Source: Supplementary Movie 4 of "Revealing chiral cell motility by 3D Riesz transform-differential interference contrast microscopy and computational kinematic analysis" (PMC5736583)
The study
The authors develop a label-free 3D imaging method, RT-DIC (differential interference contrast images converted by a Riesz transform filter into shadow-free, bright-object images), plus computational analysis of cell shape and motion, and apply them to neuronal growth cones and Dictyostelium cells.

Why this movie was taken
It shows the shape analysis applied over time to one growth cone (cell #2) of a cultured embryonic mouse hippocampal neuron in 3D collagen gel, growing toward the objective. No treatment or fluorescent label is described; colours are computed. Green: RT-DIC intensity. Blue: voxels judged fiber-like. Red/pink: voxels judged to be distal tips of fibers. Collagen fibers in the gel can also be visible in this imaging. Left panel, top view; right panel, backside view of the same 3D rendering. Stacks were taken every 1 s (planes 250 nm apart, about 16.5 × 16.5 × 10 µm); the printed clock runs from 0 to 5 min 14 s, played at 30× speed. Scale bar 2 µm. The colour bar marked Time is not explained.

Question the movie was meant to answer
Where are fiber-like and tip-like structures in the growth cone in 3D, and does their arrangement change over time?

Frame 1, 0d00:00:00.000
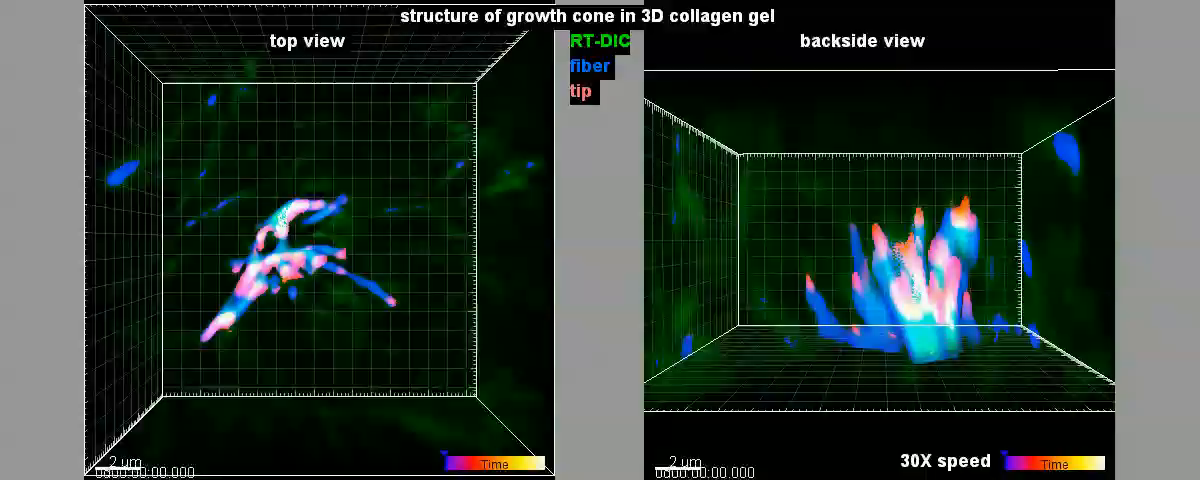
The growth cone is the motile end of a hippocampal neurite, here pushing through collagen gel toward the objective. In growth cones generally, a microtubule-rich core feeds a peripheral zone where actin polymerises at the membrane. Bundled actin pushes out filopodia, while myosin-driven retrograde flow pulls the network back. A filopodium lengthens or shortens according to that balance, and adhesion to matrix can turn the pull into traction. Nothing here labels actin, microtubules or adhesions; contrast comes from refractive-index differences, and software then marks fiber-like and tip-like shapes. The movie asks where these protrusions lie in 3D and whether they rearrange over seconds to minutes.

At the start the cone is already spread and highly branched. From the side, a thick, optically dense base, probably the cone body, splays into about eight or more fingers of different heights, most capped by tip signal, as expected of filopodia. Seen from above, one slender process reaches well out from the main mass and ends in a tip. Tip calls also run along the dense centre, perhaps because upright protrusions are seen end-on or short ones are crowded together. Detached fiber-like pieces around the cell are probably collagen. One time point cannot show which fingers are growing.

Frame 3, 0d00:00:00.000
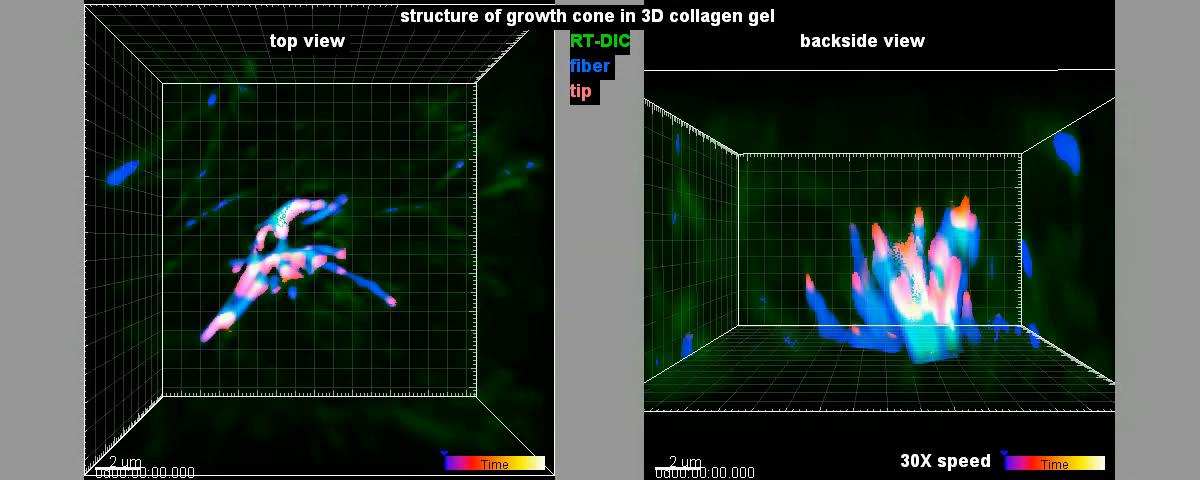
The growth cone has not visibly rearranged. Its fingers keep the same number, heights and tip caps from the side, and the slender outlying process still ends at the same place from above. The clock has not left zero, so this is most likely the same stack shown again, and the stillness is not evidence that the filopodia are stable or that actin assembly and retrograde flow are in balance.

Even a true one-second step might have looked much the same. In other growth cones, filopodia typically extend or retract at roughly 0.1 µm per second or slower, less than the 250 nm spacing between planes here. Growth or retraction of a finger should therefore show only as displacement sustained over several seconds, and small flickers in the tip calls should not be read as motion.

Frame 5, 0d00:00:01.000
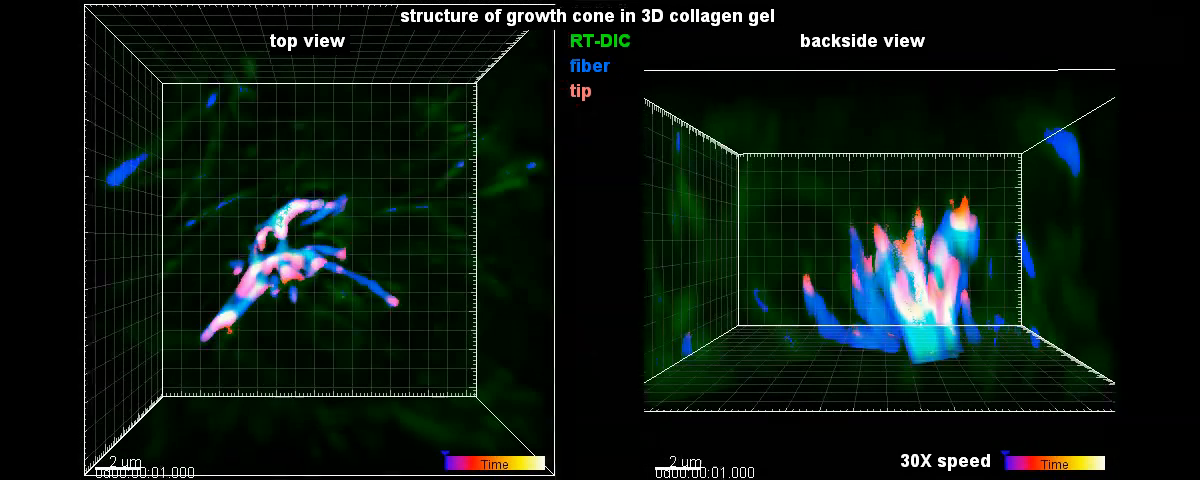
The growth cone holds its shape over this first true one-second step. All the main fingers stand at the same heights in the side view, the tallest still capped by tip signal, and the slender outlying process ends where it did before. That fits the slow filopodial movement expected over one second, but it is too short to tell a paused finger from one creeping forward or back.

The clearest difference lies outside the cell. A detached fiber-like piece, probably collagen, gains a small extension at its upper end. Collagen is unlikely to lengthen that way in a second, and with neighbouring pieces almost unmoved there is no sign that the cone is pulling on the gel. More likely, faint voxels crossed the fiber threshold. The small shifts in tip calls on the dense centre and beside the tallest finger are similar in scale, so they are not evidence of new protrusions.

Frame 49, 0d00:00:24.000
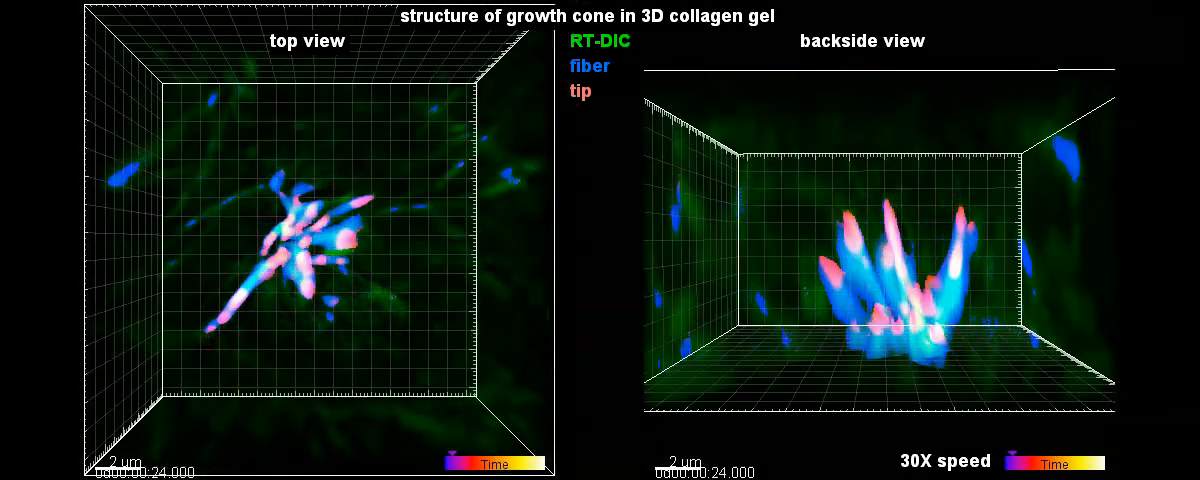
The growth cone has remodelled substantially within 23 seconds, from a crowded brush of protrusions to fewer, well-separated fingers. The centre reorganises in two steps: by about 10 s its closely packed fingers form a broad, fiber-like lobe, which from about 20 s resolves into distinct tip-capped fingers splayed apart. The lobe may be a thin actin-rich veil between filopodia that then withdrew or split, or filopodia bunched too tightly to separate. The tallest finger on the opposite side keeps roughly its height, so turnover is local rather than a collapse of the whole cone.

The slender outlying process is lost from the fiber calls. It breaks into pieces while its end stays almost in place until about 18 s, and is then gone from the fiber and tip calls by 20 s. That is unlike smooth shortening; probably it thinned below detection, because a faint RT-DIC strand still lies along its course. Most surrounding collagen pieces stay put, so strong pulling on the gel is not evident. Changes this fast suggest that filopodia here also thin, thicken and bend, and do not only grow or retract at their tips.

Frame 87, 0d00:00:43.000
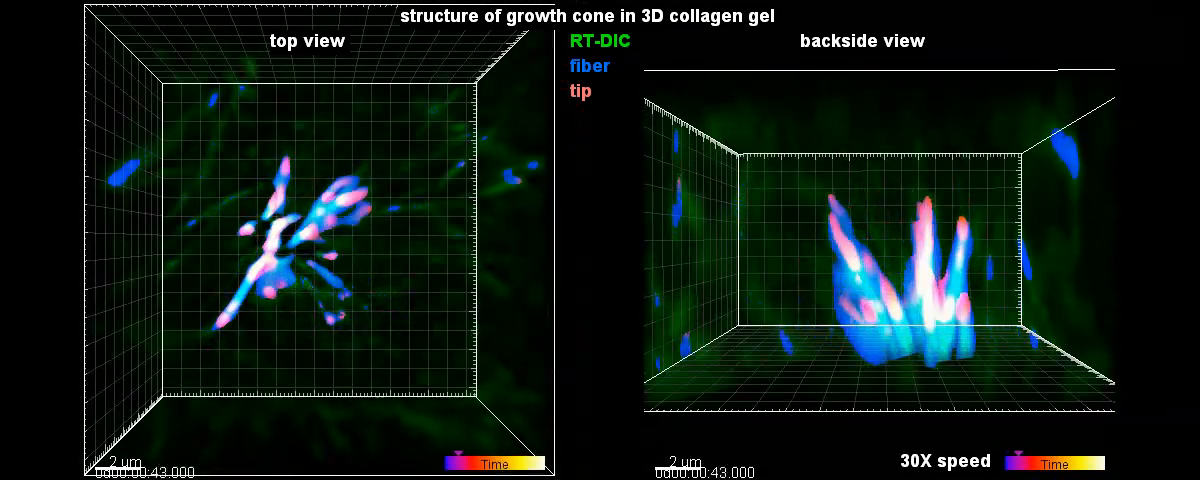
The growth cone keeps remodelling, gathering its splayed fingers into fewer, tighter groups. The short outer finger in the side view broadens by 30 s into a low flap whose interior drops out of the fiber calls while RT-DIC signal remains. That signal is diffuse but nearly as strong as in the fiber-like parts beside it, so the flap is a broad protrusion, either a lamella or a blunt lobe, that fails the fiber test because of its shape. It shrinks over the next several seconds and is absorbed into the base by about 40 s, probably actin-driven spreading followed by withdrawal.

A thin finger appears behind the central one by 26 s. The two draw together and are indistinguishable by 43 s, through lateral zippering or simply overlap in this view. From above, a stub grows steadily into a slender, tip-capped process, the best case yet for filopodial extension. On another side, fingers thin and fragment, while the long process opposite barely moves. Growth and loss are therefore locally controlled. Nearby collagen stays put, so these movements need no visible pull on the gel.

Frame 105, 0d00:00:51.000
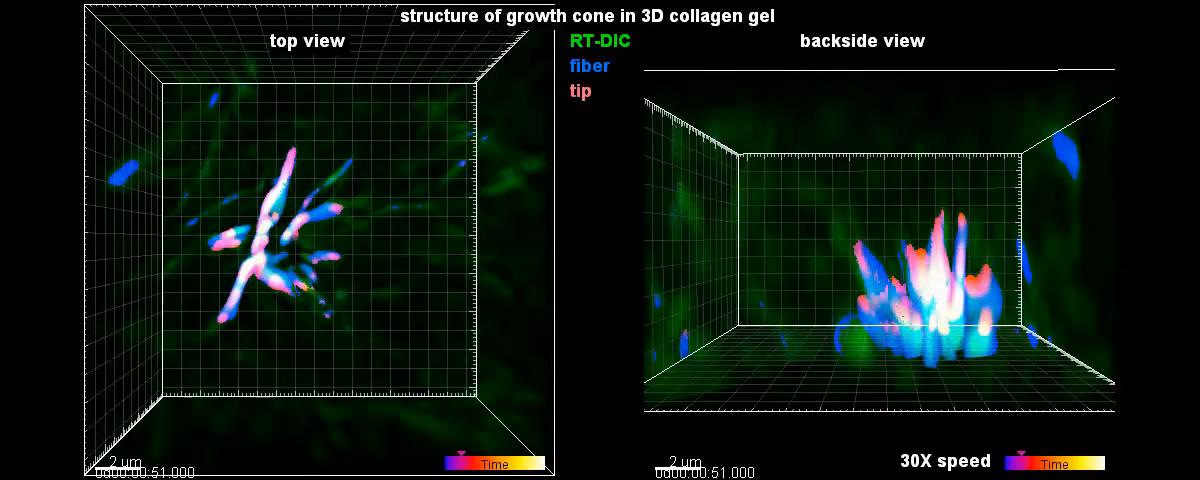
The growth cone thins one group of fingers while building on the other side. The tall outer finger in the side view holds its height in the fiber calls until about 46 s, then stands roughly 2 µm lower by 48 s and barely changes afterwards. Its RT-DIC signal falls by more than half over the same two seconds, yet a faint strand keeps the finger's former direction and height. So the finger mainly thinned below detection; retraction of its end is not shown. From above, the bushy cluster probably corresponding to it thins over the same seconds, leaving one prong as an RT-DIC strand.

Beside this finger, the base bulges at 46 s, then becomes a rounded outline around RT-DIC signal as strong as its rim, probably another low, broad lobe. The opposite short finger broadens into a wider lobe with tip calls along its concave upper edge, perhaps membrane spanning two filopodia. The central bundle opens into staggered fingers, suggesting that the earlier merger was reversible bundling or overlap. From above, the slender upper process lengthens slightly and thickens. The largest collagen piece stays put, so there is still no visible traction.

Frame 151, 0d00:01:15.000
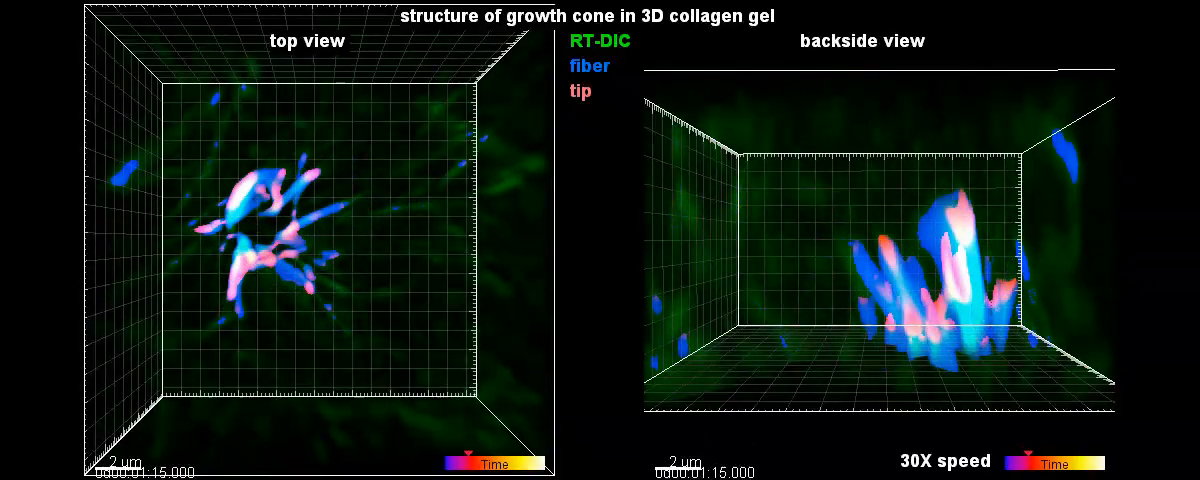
The growth cone turns its central pair of fingers into one broad blade, its largest single protrusion so far. The pair stays separate until about 56 s, then merges by 1:00 into a column up to 1 µm taller, which widens and thereafter barely rises. From above, the long straight process swells into a leaf over the same seconds. Part of the leaf fails the fiber test at 1:04, although its RT-DIC signal is as strong as in the rest of the blade or stronger. The blade there is therefore thick, not a membrane-thin veil: probably actin-driven spreading between or along the two filopodia, filled with cytoplasm. By 1:15 it is a curved, fiber-like arc. These joint changes in both views make the earlier "overlap" reading less likely here.

Elsewhere, protrusions withdraw: the low rounded lobe is gone by 1:11, and the opposite lobe splits, leaving a small forked remnant. The slanted outer finger reappears long by 1:04, probably partly by crossing the detection threshold, then shortens. By 1:15 the protrusions surround a gap that is dark in RT-DIC too, suggesting reorganisation around the cone's rim rather than net advance. The large nearby collagen pieces remain in place.

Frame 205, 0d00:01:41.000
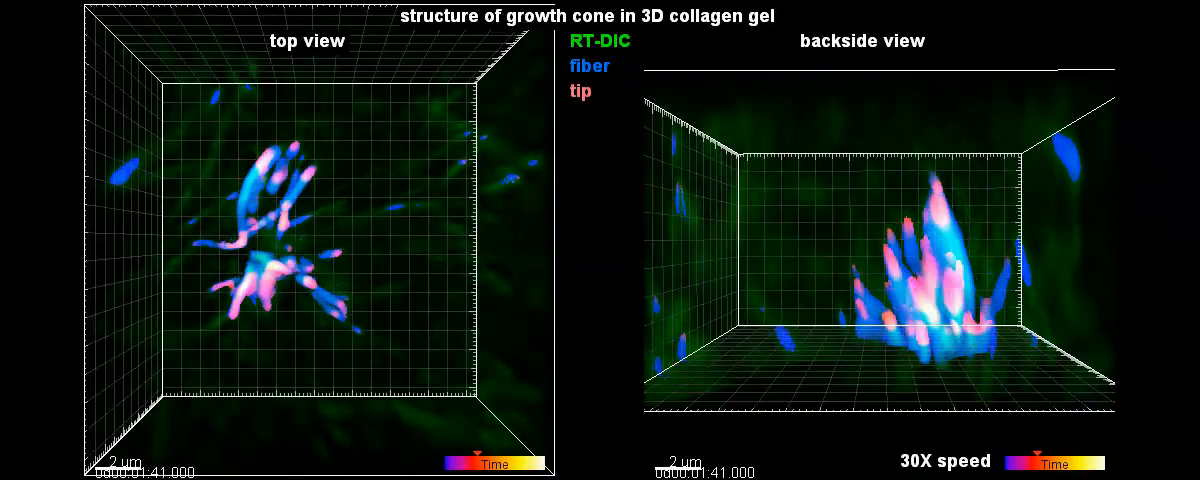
The growth cone converts its broad blade back into a narrow, tip-capped spire. The blade loses its side flap between about 1:19 and 1:28 without losing height; the flap is fainter in RT-DIC than the spire it borders, as expected of a thinner sheet. The spire then sharpens, rises by a little under 1 µm by 1:41 and leans over, so that its tip travels at close to 0.1 µm per second, a rate within reach of actin assembly. From above, the curved arc also straightens and reaches farther outward. Probably the membrane between bundled filopodia withdrew while actin assembly at the bundle's end continued.

The neighbouring forked remnant repeats the cycle. It swells into a lobe rich in tip calls by 1:24, narrows by 1:33, and is a thin, outward-slanting finger by 1:41. Sheets here therefore look like transient stages that can resolve into filopodia, not just withdraw.

On the far side, the slanted outer finger drops out between 1:33 and 1:38, while staggered tip-capped fingers stand nearer the spire. From above, a long side process disappears late, probably by retraction or thinning. The large collagen pieces remain in place.

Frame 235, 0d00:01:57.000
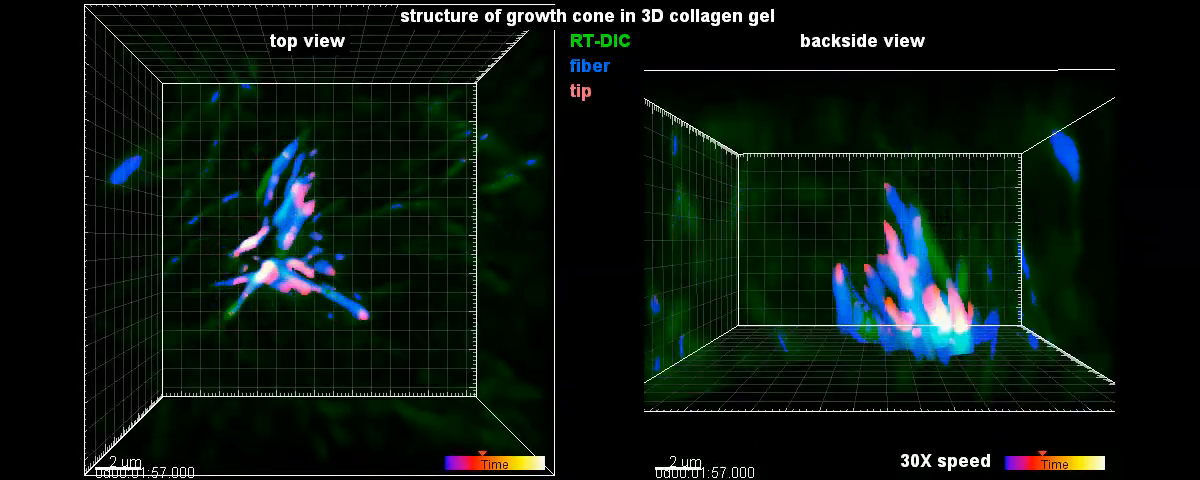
The growth cone's tall spire loses bulk and splays rather than retracting. After edging up until about 1:46, its fiber and tip calls flicker and strip away from the outer edge and top, yet RT-DIC signal keeps nearly the full height until 1:54. That signal weakens by roughly half between 1:41 and 1:57, so the protrusion is still there but thinner. From above, the curved arc loses its fiber calls and its RT-DIC outline separates into two or three parallel strands. Probably a thick bundle loosened into thinner filopodia with some membrane between them. By 1:57 a fiber-like, two-pronged blade stands along the inner side of the fading spire, so filopodia may be re-forming from it.

The outward-slanting finger beside the spire is gone by 1:47. On the opposite flank, a fragmented finger grows into a slender, tip-capped one by 1:50, then broadens; a patch near its base fails the fiber test by 1:57 although RT-DIC is strong there. It probably corresponds to the side process that becomes continuous and straight from above. The large collagen piece stays put.

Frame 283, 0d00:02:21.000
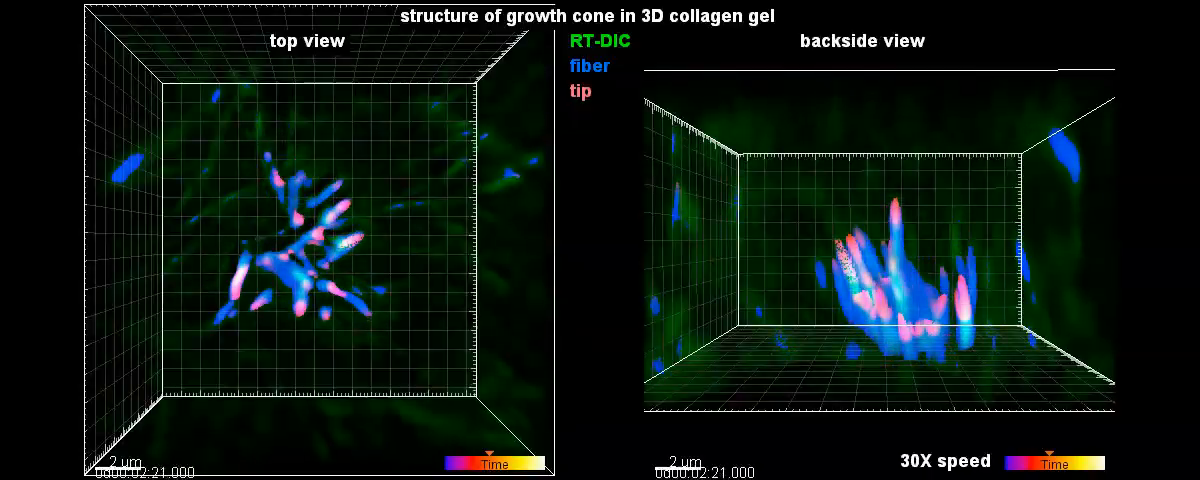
The growth cone redistributes its height, replacing one tall pair of filopodia with a comb of fingers. The two-pronged blade first sharpens into separate tip-capped spires by 2:06 as the remains of the old spire narrow beside it. The taller spire appears as RT-DIC alone at 2:09, nearly full height, narrow, and among the densest structures in the cone. Missing fiber calls therefore cannot by themselves identify a sheet or a loss. Probably the same finger, fiber-like again by 2:10, sinks about 3 µm by 2:16 while its tip moves outward by 2 to 3 µm and its RT-DIC signal fades. Sinking and sideways travel together fit a filopodium that tilts over as it thins or shortens.

On the opposite flank, the rimmed lobe at 2:06 gives way to fingers by 2:09. One member of the new comb then rises by about 1.5 µm by 2:21, probably through actin assembly outpacing retrograde flow. From above, the upper cluster fans out into diverging fingers. The large collagen piece stays put, so visible traction is still lacking.

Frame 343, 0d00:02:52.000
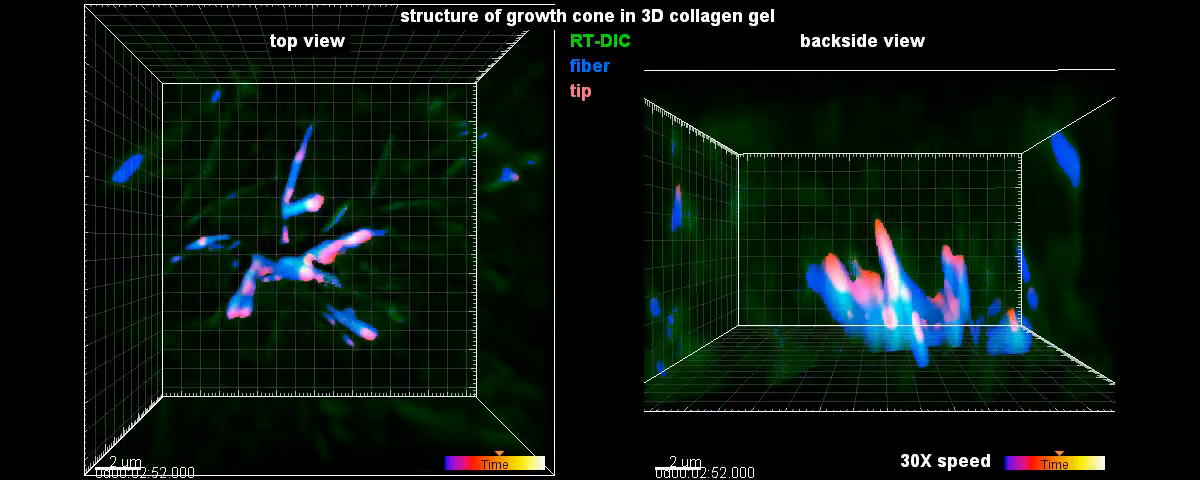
The growth cone consolidates from a comb of about a dozen fingers into a few longer arms. From above, the upper fan gives way to one process reaching roughly 1–1.5 µm farther out. It gets there in steps: thin parallel strands by 2:31, a shorter reach at 2:36–2:42 as a side branch becomes clear, then renewed extension. Actin assembly probably wins, loses and wins again against retrograde flow, though intermittent detection may contribute.

The central spire drops out of most fiber calls by 2:26, fading over about four seconds, and only a faint upright strand stands near its place at 2:32. A thicker, leaning spire reaches nearly the same height by 2:36 and, despite a dip, remains at 2:52; whether it is the same filopodium, thickened and tilted, is unclear.

At 2:36 one process fails the fiber test in both views, but in RT-DIC it is spindle-shaped and one of the densest in the cone. It is a thick, swollen finger rather than a thin veil, and thinner fiber-like fingers occupy its place by 2:42. The outlying process that appears by 2:52 may be a filopodium or newly detected collagen. The large collagen piece stays put.

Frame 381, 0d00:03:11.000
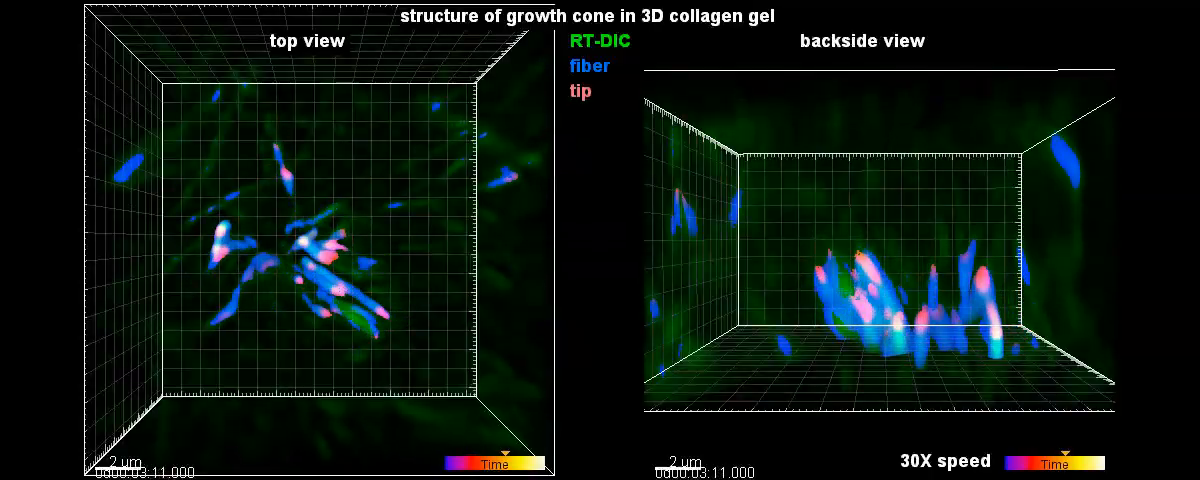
The growth cone shifts its protrusive activity to its flanks as the central spire withdraws. The spire is almost full height at 2:55 but roughly 1.5–2 µm lower by 2:58, and no strand of its former height remains in RT-DIC, consistent with rapid retraction or tilting. From above, the long upper process also shortens as its side branch swings round and merges with it, and by 3:11 a thinner strand lies there at a different angle, cut off from the base in the fiber calls.

A low stub on one flank meanwhile broadens, then rises more than 2 µm into a slender tip-capped column, with most of the gain by 3:04. Actin assembly probably outpaced retrograde flow, then came closer to balance. It appears to match the outlying process seen from above, which thickens alongside it, making a filopodium more likely than collagen.

On the opposite flank, areas without fiber calls open from about 3:00 in both views, and fiber calls partly refill them by 3:11. In RT-DIC these areas are themselves dense, elongated ridges, so they are probably thickened fingers lying side by side rather than thin veil stretched between fingers. The large collagen piece stays put.

